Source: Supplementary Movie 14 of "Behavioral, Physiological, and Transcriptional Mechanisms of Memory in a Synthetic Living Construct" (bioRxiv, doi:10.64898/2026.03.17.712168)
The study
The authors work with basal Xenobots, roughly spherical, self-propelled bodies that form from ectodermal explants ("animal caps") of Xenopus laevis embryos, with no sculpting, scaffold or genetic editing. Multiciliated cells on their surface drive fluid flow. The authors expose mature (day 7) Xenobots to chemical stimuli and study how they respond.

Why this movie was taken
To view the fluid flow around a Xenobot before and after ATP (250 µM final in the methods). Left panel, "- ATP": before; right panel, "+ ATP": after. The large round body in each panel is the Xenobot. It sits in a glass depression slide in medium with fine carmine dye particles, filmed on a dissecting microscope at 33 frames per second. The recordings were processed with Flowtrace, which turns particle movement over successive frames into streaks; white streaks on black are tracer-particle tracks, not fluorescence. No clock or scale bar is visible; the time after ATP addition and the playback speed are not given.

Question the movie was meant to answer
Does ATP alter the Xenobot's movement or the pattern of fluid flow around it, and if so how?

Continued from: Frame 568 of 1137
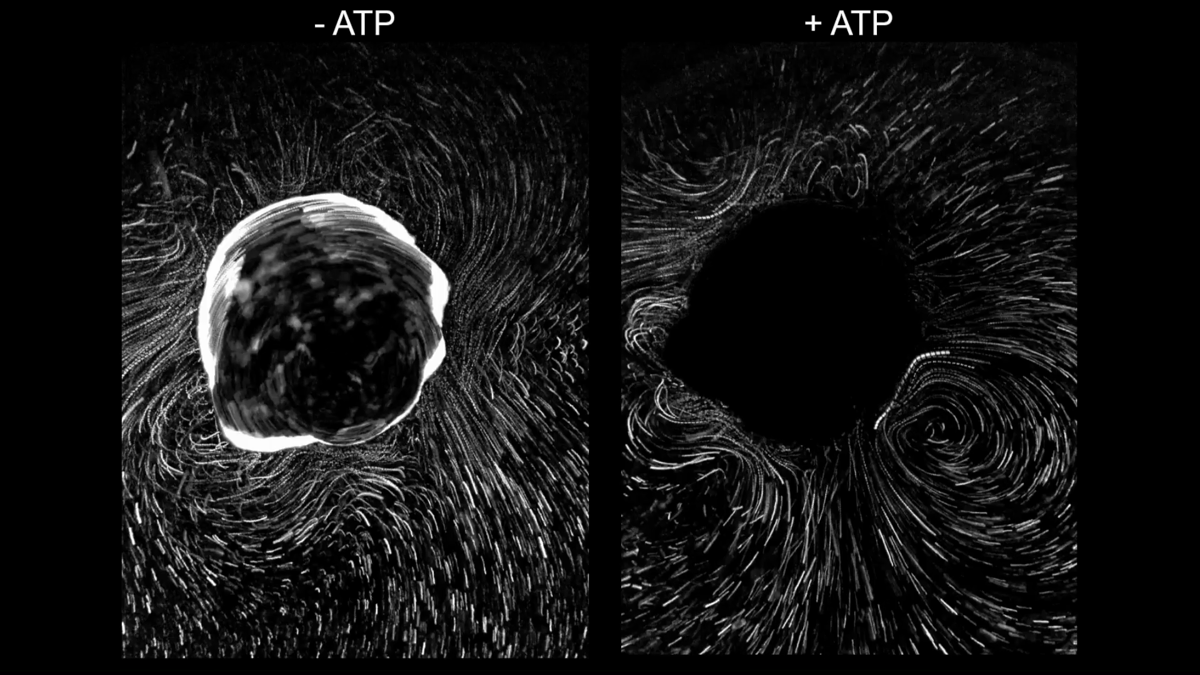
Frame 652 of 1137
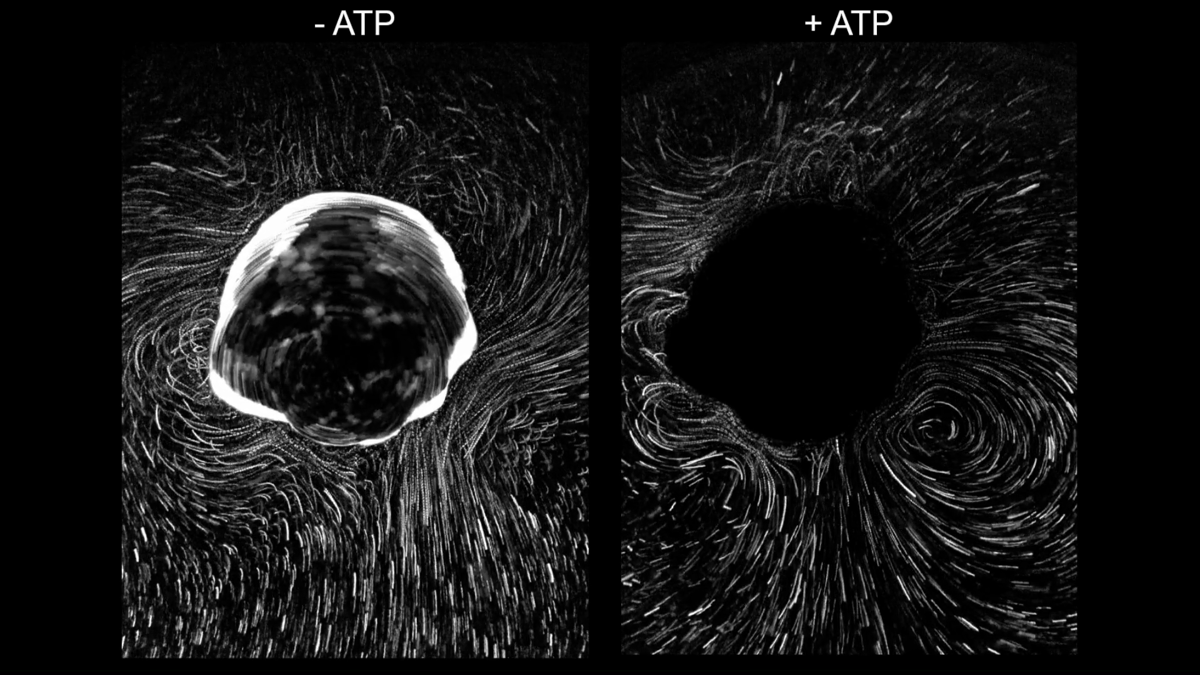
The Xenobot repeats its opening behaviour: the same bright tracer shortens along the right flank with ATP, and the body before ATP retraces its first 20-degree clockwise turn. This confirms that the clip has restarted, so steady turning here is not new evidence that ciliary torque persists.

A closer look at this stretch does refine one point. Before ATP, the left bulge climbs without pause while tracers gather into a tight coil just above its tip, on the side it is moving toward. My first description had an eddy simply travelling with the bulge, but the coil tightens during the turn. Probably the advancing bulge and nearby ciliary pumping together trap particles there, although overlap of successive positions could also make the tracks look more coiled.

With ATP, the main vortex keeps its centre beside a motionless body, leaving balanced thrust and adhesion equally possible.

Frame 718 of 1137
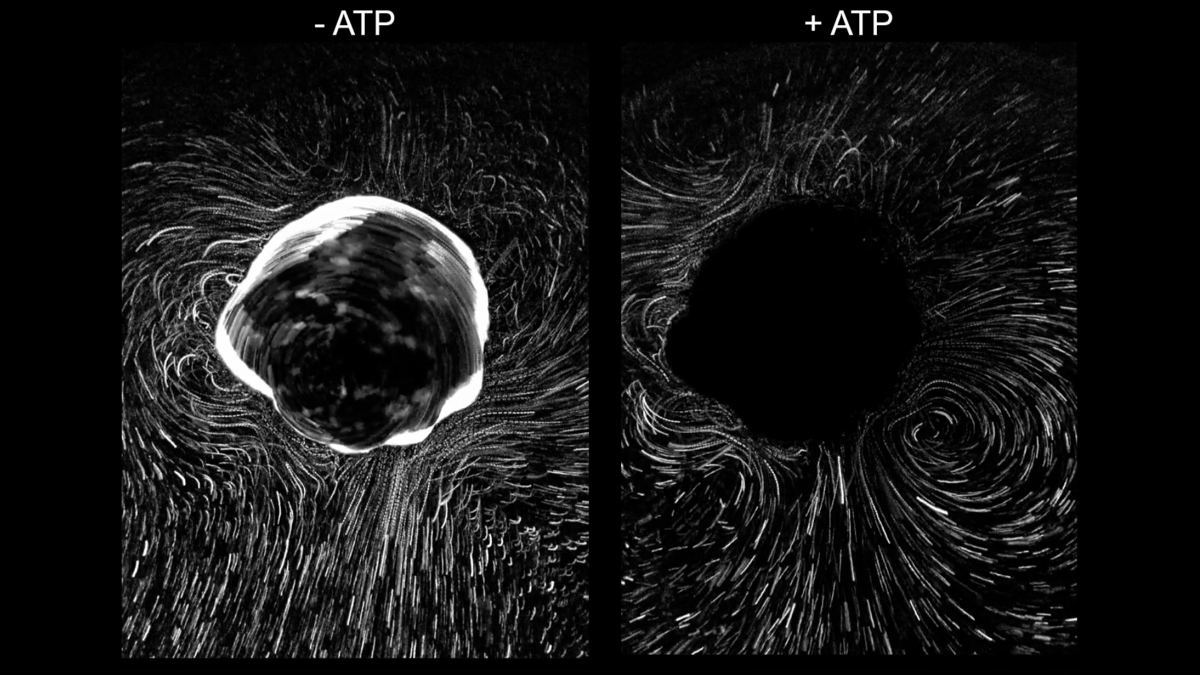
The Xenobot is still replaying its earlier clockwise turn, so its further swing of just over 20 degrees adds no independent evidence of lasting ciliary torque. Before ATP, surface spots near the off-centre pivot stay almost compact while those toward the rim smear into longer arcs, which is what a rigid body turning about that point should show.

The replay does weaken my last suggestion that particles are trapped beside the left bulge. As the bulge climbs to mid-flank, the tight coil at its tip opens into loose arcs above and below it, so any trapping is brief. Probably a small recirculation forms there and is reshaped as the bulge and its ciliated surface sweep through the surrounding fluid. The outflow column beneath the body shifts with the spin too.

With ATP, the body and its main vortex stay fixed, and only loops along the opposite flank rearrange. Pumping without locomotion continues, its cause still unresolved.

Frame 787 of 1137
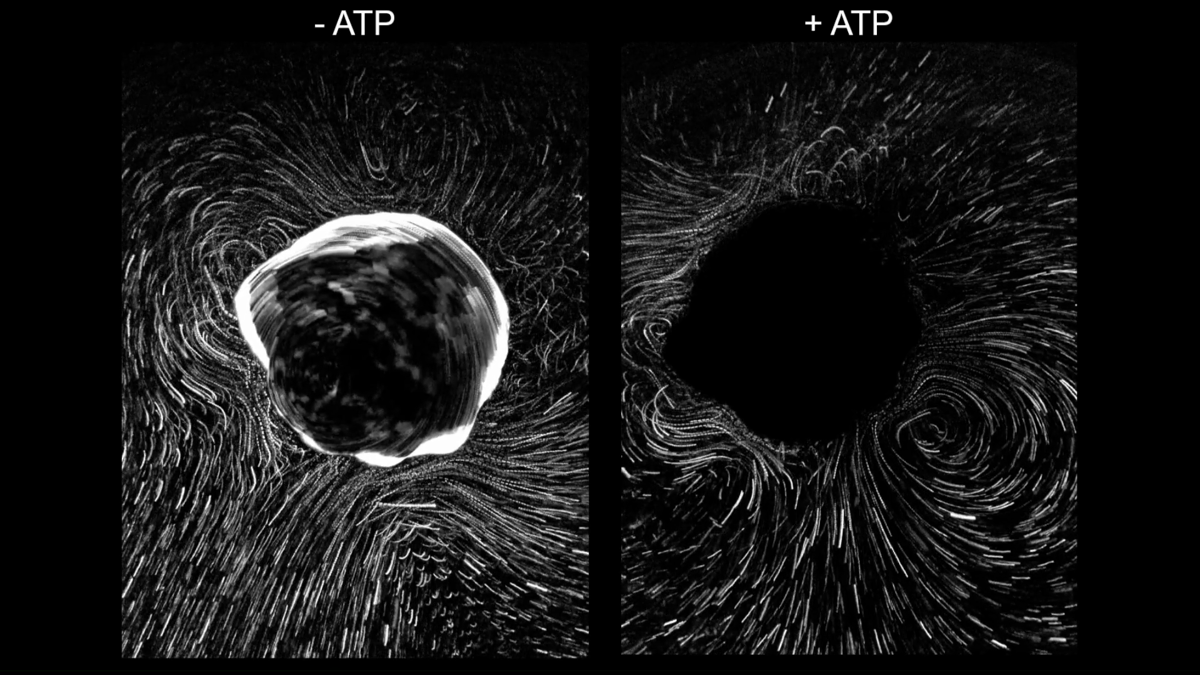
Before ATP, the Xenobot repeats a stretch already described, turning clockwise about 20 degrees around its off-centre pivot without pause, so it adds no independent evidence about ciliary torque. The replay does show how the hooked tracks arise. One bright particle below the body first leaves a steep track, bends sharply, then travels steadily leftward as the fan of tracks beneath the body tilts over it. A particle changing course when the flow pattern reaches it supports the earlier idea that hooks mark flow sweeping past with the ciliated surface, although drag from the turning body could also add to the leftward motion. The direction of the fan can be followed from its growing tracks: fluid comes in from the lower right, runs under the body and leaves down and to the left, so it is an outflow. Beside the left bulge, the loose arcs regroup into one set of nested loops above the tip.

With ATP, the body and main vortex stay fixed while smaller loops near the opposite bulge rearrange, so pumping continues without locomotion.

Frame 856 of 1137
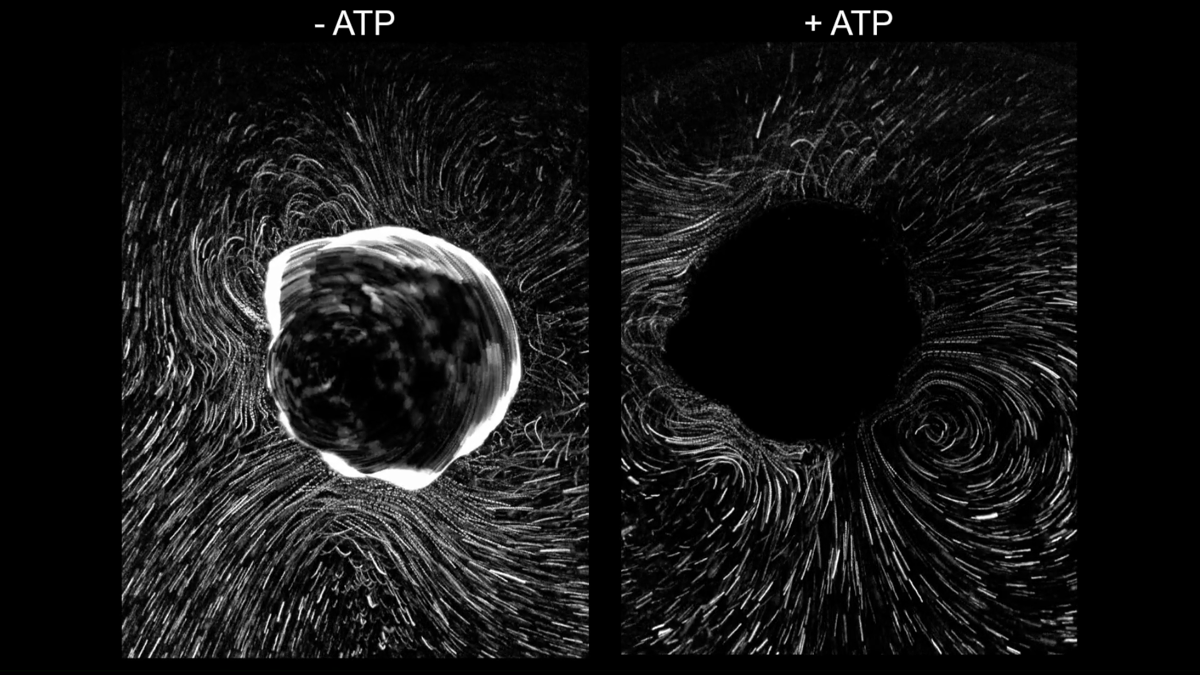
Before ATP, the Xenobot repeats its clockwise turn of about 20 degrees around the same off-centre pivot, so this replay adds no independent evidence that ciliary torque persists. It does refine the fluid reading. The bright particle beneath the body stops advancing partway through; its track then fades from the trailing end, so it either slowed or left the focal plane. My "steadily leftward" holds only for the first part. By the end, tracks next to the lower bulge form a broad arch, with the hooked zone beneath it carried leftward. Fluid close to the body probably follows the moving, ciliated surface while fluid further out changes direction more sharply, although drag and ciliary pumping cannot be separated here.

With ATP, the body and main vortex stay in place. A small closed loop beside the left bulge disappears and tracks below it spread into a wider arch, so local flow varies without any return of locomotion.

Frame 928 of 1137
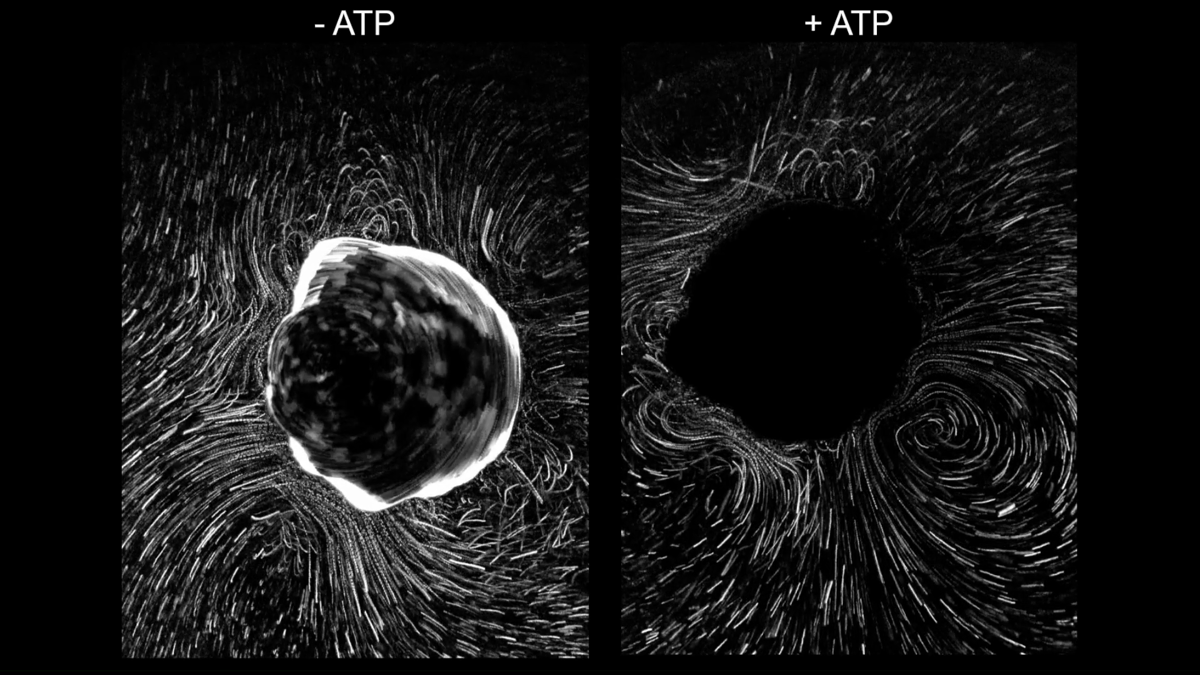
Before ATP, the Xenobot replays a familiar clockwise turn of about 20 degrees, with its upper left bulge nearing the top and its lower bulge swinging left around the same pivot. This adds no independent evidence that ciliary torque persists, but it does show how the left eddy develops. The broad arch beneath the lower bulge tilts into a fan along which fluid climbs toward the body before turning left, while the hooked tracks under it move left into the hollow of a wide curve. That hollow probably becomes the core of the left eddy, so hooks can mark slow fluid at an eddy's centre as well as sweeping flow. Nested arches also pass over the top with the upper bulge, as expected if its ciliated surface carries the pattern.

With ATP, the body and main vortex stay fixed. Above the upper left flank, bright particles descend toward the body while neighbouring tracks run along that flank and away from it. Fluid is therefore drawn in from above and pushed out to the side, which fits the earlier outflow reading and adds its source.

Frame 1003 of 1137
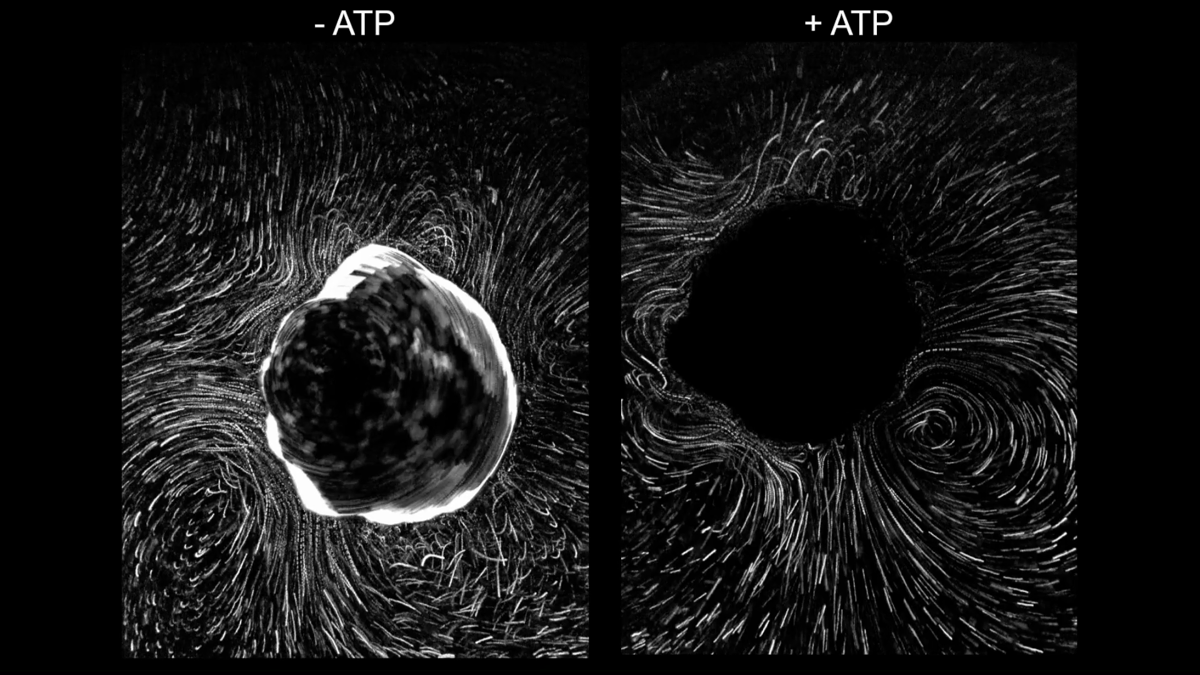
Before ATP, the Xenobot replays another clockwise turn of roughly 20 degrees about its off-centre pivot, so this adds no independent evidence of lasting ciliary torque. It does support my last suggestion about the left eddy: the hollow beneath the lower bulge moves left as the body turns, and tracks close around it into a clear eddy with short, hooked tracks at its core. The hooked zone on the trailing side slides beneath the body.

Tracks near the body also hint at where the driving force acts. Beside the left flank and lower bulge they break into separate dots, meaning particles jump further between frames, whereas many outer tracks are continuous. Flow is therefore probably fastest near the ciliated surface, as surface pumping predicts, although the moving body adds drag.

With ATP, similar dotted tracks lie beside the motionless body, where such drag is absent, so cilia must still be pumping. The main vortex stays anchored, while loops by the left and upper flanks open into wavy tracks.

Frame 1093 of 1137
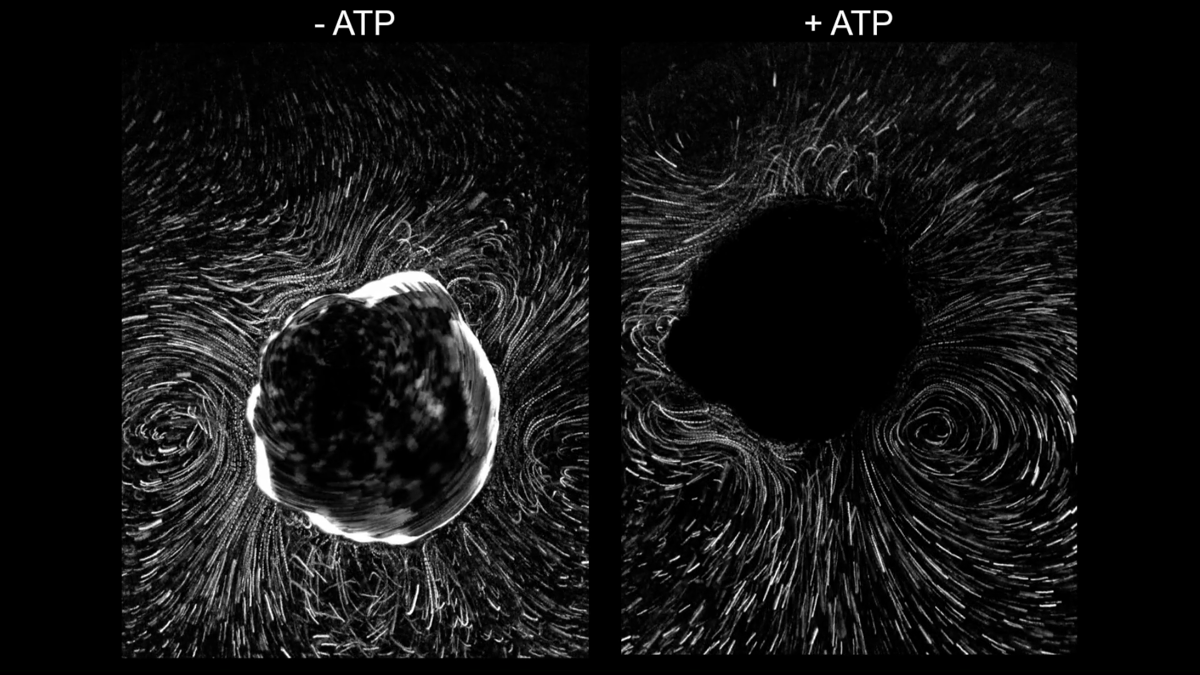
Before ATP, the Xenobot replays a clockwise turn of about 20 degrees while sliding left and down, so ciliary torque gains no independent support. The fluid sorts into two circulations: the left eddy climbs to mid-flank and tightens, and another forms off the right flank. The hooked tracks settle beneath the body, between two bundles along which fluid rises toward either flank. This revises my view of them as a trailing-side feature: they probably mark slow, shifting fluid where two opposing circulations meet, its direction changing as the body turns.

With ATP, one particle beside the upper left flank shows the outflow clearly. Its track is dotted near the body, then moves outward and becomes short and continuous, so fluid leaves fast and slows with distance. Neighbouring tracks run the same way, and fluid has left past this flank throughout the recording, which supports lasting pumping by cilia on the surface. The body and main vortex stay fixed; whether balanced thrust or adhesion holds the body remains open.

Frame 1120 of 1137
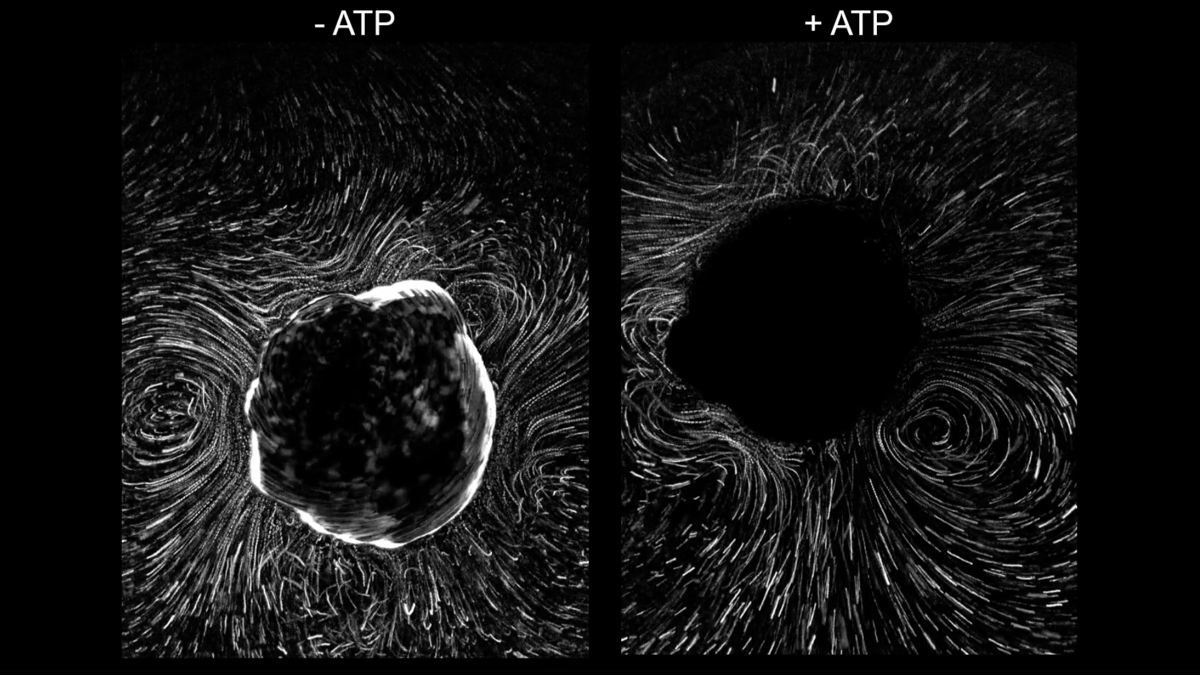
Before ATP, the Xenobot replays the last part of its turn, where it moves distinctly more slowly. It rotates clockwise by only about 5 degrees, where its earlier pace would give about 8, and its bright edge narrows. The slowing is therefore real, but it comes from the same original run, so it is not a second case, and fading torque or greater drag at the glass could each explain it.

The edge stays thin at the upper left and broad along the right and bottom, as expected if the body has swung across to the far side of its pivot. The left eddy climbs a little while the right one descends, so the flow still turns with the ciliated surface.

With ATP, the body and main vortex stay fixed. Loops by the left bulge widen and hooks above the body open into crossing arcs, so cilia keep pumping without moving the body. Whether balanced thrust or adhesion stops the body remains unresolved.

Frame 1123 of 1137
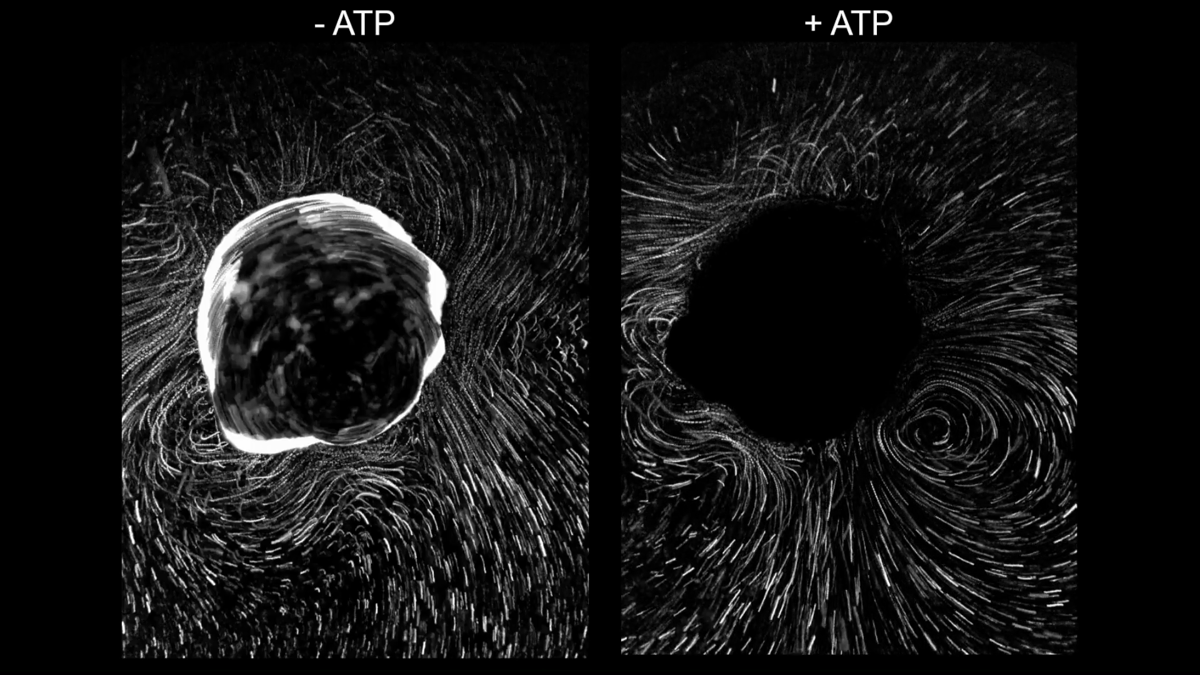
The Xenobot did not make this move: before ATP, its recording has restarted again, returning the bulges to the lower left and right within three frames, far too fast for cilia to carry a body through viscous fluid. With ATP, tracks and body show no clear change, so this time only one recording jumped; the difference is no ATP effect, and the two clips should not be compared moment by moment.

The jump again sets the start of the turn beside its end. The quiet centre of the surface arcs lies at nearly the same place in the dish, but in the lower part of the body at the start and toward its upper left at the end. That supports rigid turning around one lasting off-centre point, through uneven ciliary thrust or contact with the glass. The bright edge is much broader at the start, again hinting at slower movement by the end. With ATP, the main vortex remains anchored.

